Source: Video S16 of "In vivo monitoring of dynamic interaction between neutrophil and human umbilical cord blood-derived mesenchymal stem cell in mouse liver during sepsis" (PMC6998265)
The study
The authors inject human umbilical cord blood-derived mesenchymal stem cells (hUCB-MSCs) into the tail vein of mice, induce sepsis 24 h later with intraperitoneal lipopolysaccharide (LPS), and image the liver of living, anaesthetised mice by two-photon microscopy to study how host cells and the injected cells behave.

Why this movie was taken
It belongs to a preliminary comparison of two LPS doses in hUCB-MSC-treated mice, 24 h after LPS. This is the high dose (25 mg/kg, also used in the survival study); a companion movie shows 0.5 mg/kg. The mouse is LysM-GFP+/−. Green: neutrophils (endogenous GFP). Red: hUCB-MSCs labelled with CellTracker CMTPX before injection. Single panel. The methods give 1 µm steps at a depth of 40 µm, one image every 60 s; the printed clock runs from 00:00:00 to 00:30:00 (30 min). Scale bar 30 µm.

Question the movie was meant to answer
At the high LPS dose, how many neutrophils are in the liver field, and how do they behave around the injected cells?

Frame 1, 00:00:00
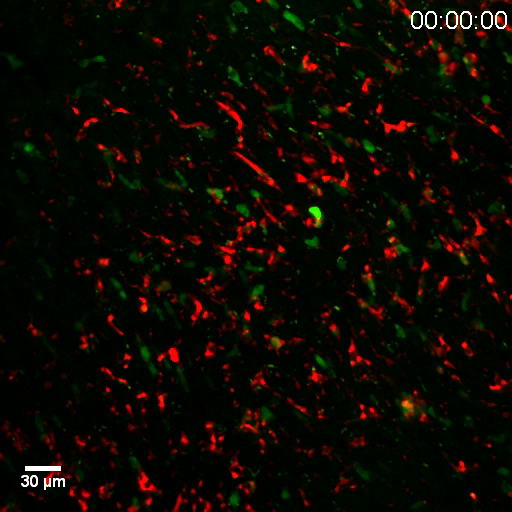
This is the liver of a living septic mouse, where portal and arterial blood percolates through sinusoids: narrow capillaries lined by fenestrated endothelium and patrolled by resident macrophages, the Kupffer cells. LPS activates these cells through TLR4. In other endotoxaemia studies, neutrophils then stiffen, adhere to the sinusoid wall, partly through CD44 binding hyaluronan, and accumulate. The experiment asks how many neutrophils are present 24 h after a high LPS dose, and whether they crawl, stop or linger beside hUCB-MSCs given about 48 h earlier.

At the start, one LysM-GFP cell far outshines the rest; its compact body, roughly 10 µm across, fits a neutrophil, and it abuts CMTPX-labelled material. Dozens of dimmer GFP cells, many elongated as if moulded to sinusoids, are scattered around it. Some may be monocytes or Kupffer cells, since LysM is active there too, or neutrophils lying deeper, so a count depends on the threshold.

CMTPX marks many small, branched or strand-like bodies, some aligned like sinusoids. Few resemble whole, large MSCs. Some are probably deformed cells or fragments, or Kupffer cells that engulfed dye-bearing debris. GFP and CMTPX touch or overlap in places, but one frame cannot separate contact, uptake and chance proximity.

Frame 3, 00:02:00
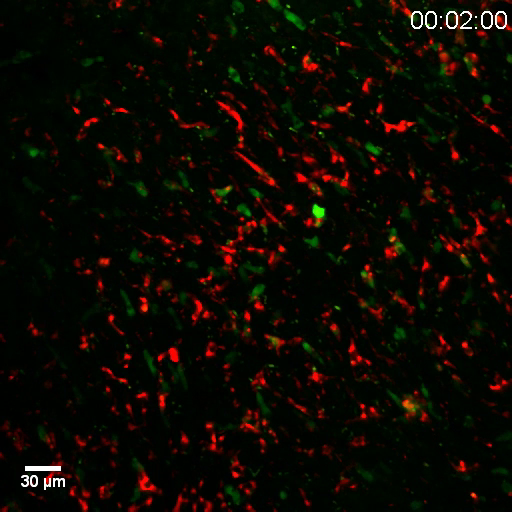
The GFP cells are actively reshaping, and several are creeping along what are probably sinusoids, while the CMTPX-labelled bodies around them hold still. That contrast rules out whole-tissue drift and shows that the labelled material is lodged rather than carried in blood. The brightest cell pulls in the narrow end that lay over its CMTPX-bearing neighbour, becomes blunter and shifts about 2 µm, yet stays beside it. This fits actin-driven probing by an adherent neutrophil. The uncovered half of the neighbour keeps a dim GFP signal of its own, unlike most CMTPX bodies, so the two labels mix there even without the bright cell. A host macrophage holding dye, a second GFP cell beneath, or a thin process left behind could each explain that.

Among the dimmer cells, some elongated ones advance by several micrometres in two minutes, slow enough for integrin- or CD44-based crawling and far too slow for flow. An elongated GFP cell also appears beside the mixed GFP/CMTPX cluster, by crawling in or moving into focus. Others, including the one just below the brightest cell, barely move. The movers are more likely neutrophils or monocytes than sessile Kupffer cells; the stationary ones remain ambiguous.

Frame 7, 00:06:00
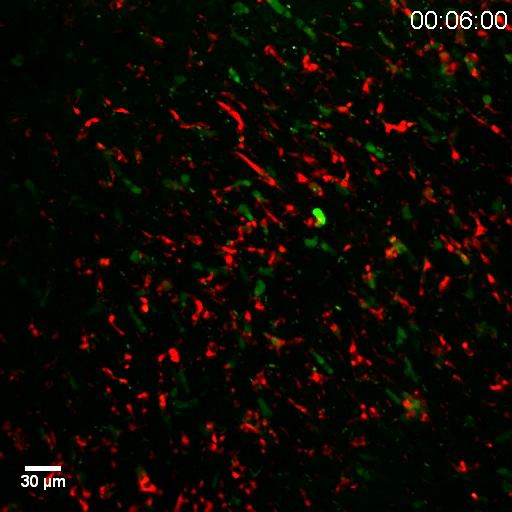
The GFP cells are sorting into two behaviours: some crawl past the lodged CMTPX-labelled bodies, others linger beside them. One GFP cell overlying a V-shaped body slides off along one arm, moving roughly 15 µm in four minutes. Another, touching the tip of a branched body, keeps its base in place while its front stretches past the tip and then draws back by a similar distance. Both bodies stay in place, so neither contact was engulfment: one was passage, the other brief probing. At about 4 µm/min, this fits adherent neutrophils, or possibly monocytes, crawling on sinusoidal endothelium.

The brightest cell instead retracts, spreads sideways, then extends again over its neighbour, shuttling only a few micrometres. Repeated return strengthens the case for active probing or local retention, but optical overlap still cannot prove binding or uptake, especially as the neighbour carries some GFP itself. Below it, a dim elongated cell crawls up to the stationary one, covering about 10 µm in four minutes until the two nearly touch. It is followed minute by minute, so this is an approach, not simply a rise into focus. No obvious influx of neutrophils is visible.

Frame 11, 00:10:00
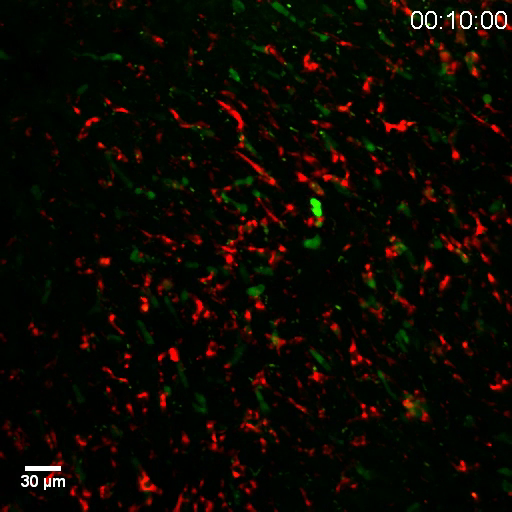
The brightest GFP cell shuttles back and forth over its CMTPX-labelled neighbour. It recoils at 7 min, reaches back over the neighbour by 8 min, then becomes two-lobed and shifts about 7 µm away by 10 min, toward the mixed GFP/CMTPX body on its other side. The neighbour stays behind with its own dim GFP, so most of the earlier overlap was reversible contact rather than engulfment, though transfer of a small fragment cannot be excluded. The lobed outline fits an adherent neutrophil extending and contracting.

Below it, the dim cell that had crawled up now slides over or under the stationary one: its tail still trails behind at 8 and 9 min, and by 10 min the two make one compact outline. Neutrophils that meet in a narrow sinusoid, or cross at different depths, would stack like this.

Another GFP cell slides along the long strand-like CMTPX body and past its end, its front advancing roughly 20 µm in three minutes. They probably share a sinusoid, with the lodged material leaving room to pass. Exchange continues without obvious net recruitment: a long-tailed GFP cell appears in a sparse area, either by crawling in or by moving into focus.

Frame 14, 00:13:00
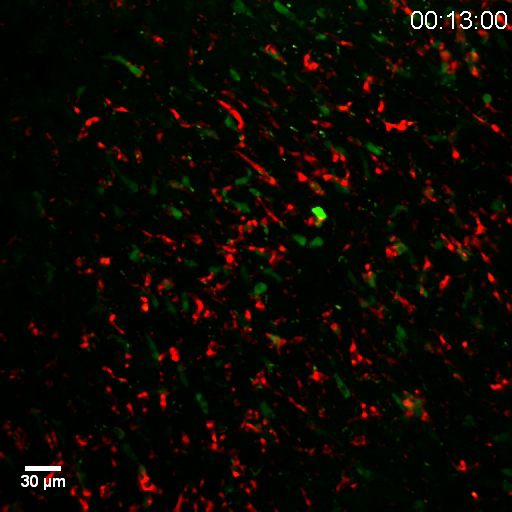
The GFP cells keep patrolling, and the brightest one turns back toward the CMTPX-labelled neighbour. Its two lobes draw into one compact body, which moves about 5 µm and overlaps the neighbour again, another round of reversible probing. Local retention looks likelier, by adhesion or by confinement in the sinusoid, but uptake remains unshown.

The stacked pair below it comes apart. From 11 min a process pushes out on the side opposite to where the dim cell had entered, and by 13 min two bodies lie side by side. Either the crawler has passed over or under the resting cell, or it has taken that cell's place while the resting cell moved on. Mature neutrophils do not divide, and both cells were seen before they met, so this is a parting rather than a division.

Elsewhere, the long-tailed cell advances about 20 µm with its tail trailing along the same path. Two other elongated cells cover roughly 25–30 µm in three minutes, up to about 10 µm/min. That steady, directed travel fits crawling along sinusoid walls, so adhesion at this high LPS dose has not stopped these cells. CMTPX bodies stay lodged, and no net influx is evident.

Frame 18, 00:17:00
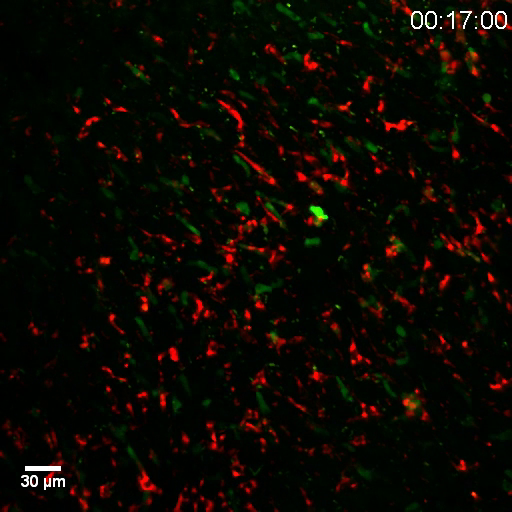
The two GFP cells below the brightest one now go separate ways. One stays put, while the other briefly closes up to it, then sends a thin process away and follows it, ending about 25–30 µm off along a short CMTPX-labelled strand. Most of that travel comes in the last two minutes, so a paused neutrophil (or monocyte) can re-polarise and leave: lingering here is reversible. At the strand's far tip, another GFP cell that had sat there stretches a process to a round CMTPX-labelled body, so the crawler is entering an occupied stretch.

Nearby, the GFP cell that left the V-shaped body earlier bends into a curve and ends lying along the long CMTPX strand, probably turning at a sinusoid branch. Another stretches from a compact to an elongated form as it advances roughly 15 µm.

The brightest cell instead stretches, then extends a lobe, but still overlaps its neighbour, strengthening local retention without showing uptake. The GFP cell beside the thick strand disappears within two minutes, by moving away or out of focus. CMTPX bodies remain lodged, and no clear net recruitment appears.

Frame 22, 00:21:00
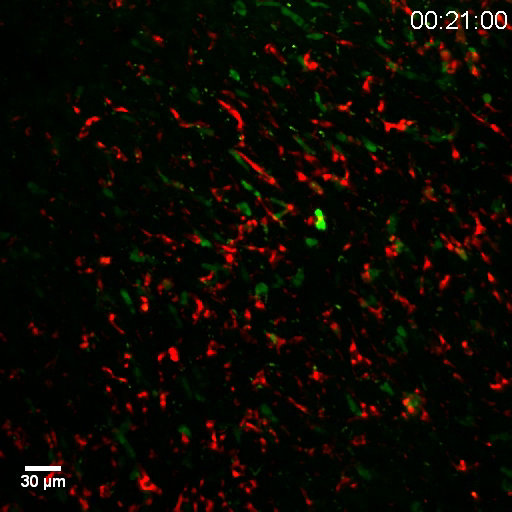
The brightest GFP cell is now working its way across its CMTPX-labelled neighbour. It draws up off it by 19 min, returns, then within the last minute pushes its leading end about 7 µm further, becoming dumbbell-shaped with the overlap at its waist. An adherent neutrophil squeezing over or past an obstacle in a narrow sinusoid would look like this, so confinement now explains its long stay about as well as adhesion. Uptake remains unshown, since depth overlap could also mix the signals.

The cell that left its resting partner very probably keeps going: a GFP cell runs up the short CMTPX strand, reaches its tip at 18 min and slides about 15 µm further in two minutes, then slows and stretches into a beaded form. The cell that had sat at the tip now drapes as a thin V over the round CMTPX body, one arm back toward the tip, the other toward the strand's lower end. The two thus pass without either lodged body moving, and the V probably outlines branching sinusoids or the round body's own fine processes, which run the same way. A third elongated cell shortens, then creeps roughly 20 µm past a CMTPX body, while the curved cell stays along the long strand. The lodged bodies thus have not halted traffic, and no clear net recruitment appears.

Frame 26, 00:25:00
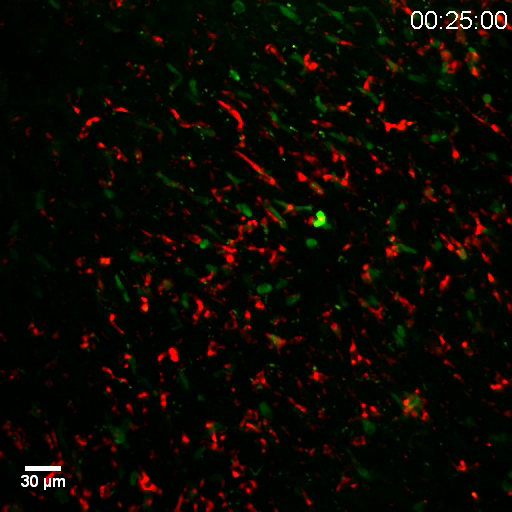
The brightest GFP cell abandons its advance without leaving its CMTPX-labelled neighbour. It withdraws the leading end by 22 min, then settles over the labelled body again by 24–25 min. My reading that it was squeezing past is therefore weakened: repeated extension and recoil fit local probing by a retained neutrophil, with adhesion or confinement still possible and uptake still unshown. A dimmer lobe shows at its edge from 24 min; it may be a protrusion or a second, deeper cell.

Nearby, the elongated GFP cell that had passed the tip of the short strand reverses and crawls back along the strand, 30–35 µm in four minutes. The route is evidently used in both directions, as expected for crawling that is not simply swept along by blood flow. The thin V-shaped cell meanwhile pulls in its lower arm by 22–23 min and sends a slim process past the round CMTPX body toward the brightest cell by 25 min, so it too is re-polarising and moving on.

The curved cell peels away from the long strand, hooks round and fades, probably leaving focus. CMTPX bodies remain lodged, without clear neutrophil clustering around them.

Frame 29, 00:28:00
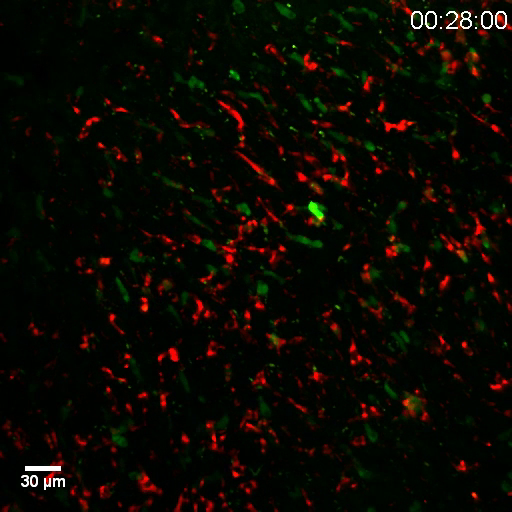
The brightest GFP cell polarises again, but its rear still meets the CMTPX-labelled neighbour. Over three minutes it extends a front toward the round CMTPX body and its bulk shifts about 8 µm, leaving the contact at the trailing end; part of that front may be the slim GFP process, which joins its outline at 26 min. A neutrophil whose uropod is held by adhesion or snagged in the sinusoid would look like this. Because the labelled material mostly stays behind as the cell moves, wholesale engulfment looks less likely, although a small ingested fragment remains possible. The dim lobe at its edge separates by 27–28 min and drifts off, so that was most likely a second GFP cell passing beneath or beside it.

The GFP cell on the short strand keeps its return course. It leaves the strand's lower end at 26 min, covers roughly 20–25 µm in two minutes, and by 27 min meets the stationary cell below the brightest one, the two joining into one long profile. It has thus retraced the route by which a cell left that partner about 12 minutes earlier, very probably the same cell. Another GFP cell advances about 20 µm to lie beside a resting one near a branched CMTPX body. These pairings probably reflect shared sinusoids: nothing converges further, so there is no sign of swarming, and CMTPX bodies remain lodged.

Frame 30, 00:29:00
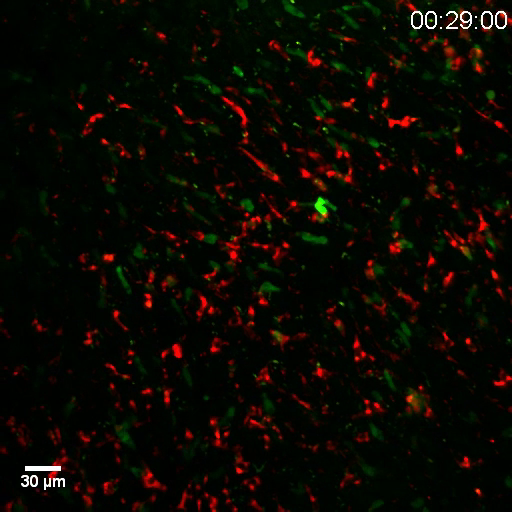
The brightest GFP cell changes shape more than place. Its compact rod bends into a two-lobed body, while its rear still meets the CMTPX-labelled neighbour. The whole tissue shifts about 4.5 µm this minute; relative to nearby labelled bodies, the cell advances only about 2 µm. It has not broken free, which fits a retained rear with a front that is re-polarising. A dimmer GFP profile beside it becomes more elongated and distinct, probably a second cell in the same or an adjoining sinusoid, while the dim cell that had separated from its other side moves further off.

Below, the merged profile loses most of its left extension, about 10 µm, while its right end stays put. Two cells were seen before they met, so the arriving one has probably drawn in its tail alongside the resting one, though the tail could also have left focus.

Farther off, one of two parallel GFP cells slides roughly 8–9 µm past its partner, and a compact one spreads into a wedge. GFP cells remain motile near the end of the recording, without visible swarming around the lodged CMTPX bodies.

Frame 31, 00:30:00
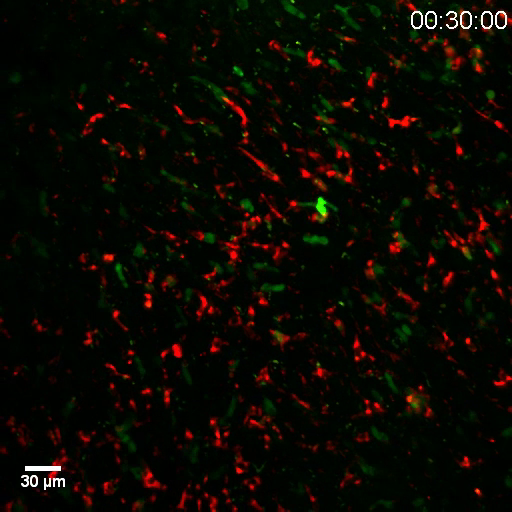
At the end of the recording, GFP cells are still reshaping and crawling, and the brightest one remains held beside its CMTPX-labelled neighbour. Its bent, two-lobed body straightens into a knobbly column while the rear keeps its contact, so the front is still re-polarising without detaching. The slim GFP process between it and the round CMTPX body grows more distinct; with the dim profile on the opposite side, it may be one deeper cell passing beneath, probably the one that had draped over that body.

At the thick strand, GFP cells form a longer profile whose front advances roughly 10 µm onto the strand's tip, probably along a shared sinusoid. The wedge-shaped cell narrows back into a rod, so its spreading was brief. The merged profile stays put and becomes beaded, as two cells lying end to end would.

Over 30 minutes, dozens of GFP cells remain in the field, roughly 80 at the start and 70 at the end by one threshold, mostly passing or pausing beside lodged CMTPX bodies. No net influx or swarming is evident, and bleaching may account for the small fall. This movie alone cannot attribute that to LPS dose or hUCB-MSCs.

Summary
Liver sinusoids are narrow blood capillaries in which LPS-activated endothelium and Kupffer cells can hold leukocytes; in endotoxaemic mice, neutrophil CD44 supports both adhesion and the start of crawling there (PMC4330908). Here, 24 h after high-dose LPS, dozens of mostly dim LysM-GFP cells occupy the field among lodged CMTPX-labelled bodies. From 2 min, GFP cells creep, stop and reshape while those bodies stay put. Some cells slide past or along labelled material (6–10 min), and the fastest travel at up to about 10 µm/min by 13 min, which fits crawling on sinusoid walls. Pausing is reversible: below the brightest cell, a dim cell crawls up to a stationary one (2–8 min), the two stack (10 min) and part (11–13 min), and one leaves along a short CMTPX strand (15–17 min). Very probably the same cell passes the strand's tip (18–21 min), turns back (22–25 min) and rejoins the stationary cell by 27 min. The brightest cell behaves differently, extending and recoiling over the same CMTPX-labelled neighbour throughout, sometimes shifting almost off it (10 min) before returning. Dimmer GFP cells appear to slip past it (24–30 min) while its front re-polarises and its rear keeps contact. The whole tissue shifts about 4.5 µm between 28 and 29 min. No clear net recruitment, swarming or engulfment appears.

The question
The movie answers partly. Roughly 70–85 GFP profiles are present at one mid-level threshold, slightly fewer at 30 min than at the start, so cells exchange without net increase. An exact count depends on threshold and depth, and some dim cells may be monocytes or Kupffer cells. Most movers pass or pause briefly beside CMTPX-labelled bodies (2–17 min). The brightest cell stays beside one neighbour for 30 min (0, 10, 17, 28 and 30 min), showing sustained proximity but neither binding nor uptake. No cluster builds around the labelled bodies. The companion low-dose movie, counted the same way, holds about 90–100 profiles, so this pair gives no sign of more neutrophils at the high dose; one field each, with unknown display settings, cannot establish a dose effect. Nothing here isolates the effect of hUCB-MSCs.

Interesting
One GFP cell far outshines the rest for 30 min, even beside dim neighbours. LysM reporters are usually brighter in neutrophils than in monocytes or macrophages, so many dim cells may not be neutrophils; depth or maturity could also explain it. The difference is clear, its meaning uncertain. In vivo Ly6G, CCR2 and F4/80 labelling with z-stacks would test it.

Most CMTPX bodies are small, branched or strand-like, unlike whole MSCs, and equally so in the low-dose companion. In another mouse study, no viable MSCs reached the liver after intravenous infusion, and label there was put down to debris or phagocytosed cells (PMC3458305). Host macrophages may therefore hold the dye, or MSCs may be deformed. The brightest cell's neighbour keeps a dim GFP signal even when that cell withdraws (4, 7 and 10 min), which would suit a dye-bearing LysM-positive cell but could be a second cell beneath. I am moderately confident that not all bodies are intact MSCs. Genetically labelled MSCs, human nuclear antigen and F4/80 staining would distinguish these.

The brightest cell's rear stays at its neighbour while its front repeatedly re-polarises, and another cell makes what looks like a round trip along one path. Adhesion, confinement or reduced flow could explain either. The motion is clear, the cause is not. Dextran flow imaging, z-stacks, and CD44 or integrin blockade would help.

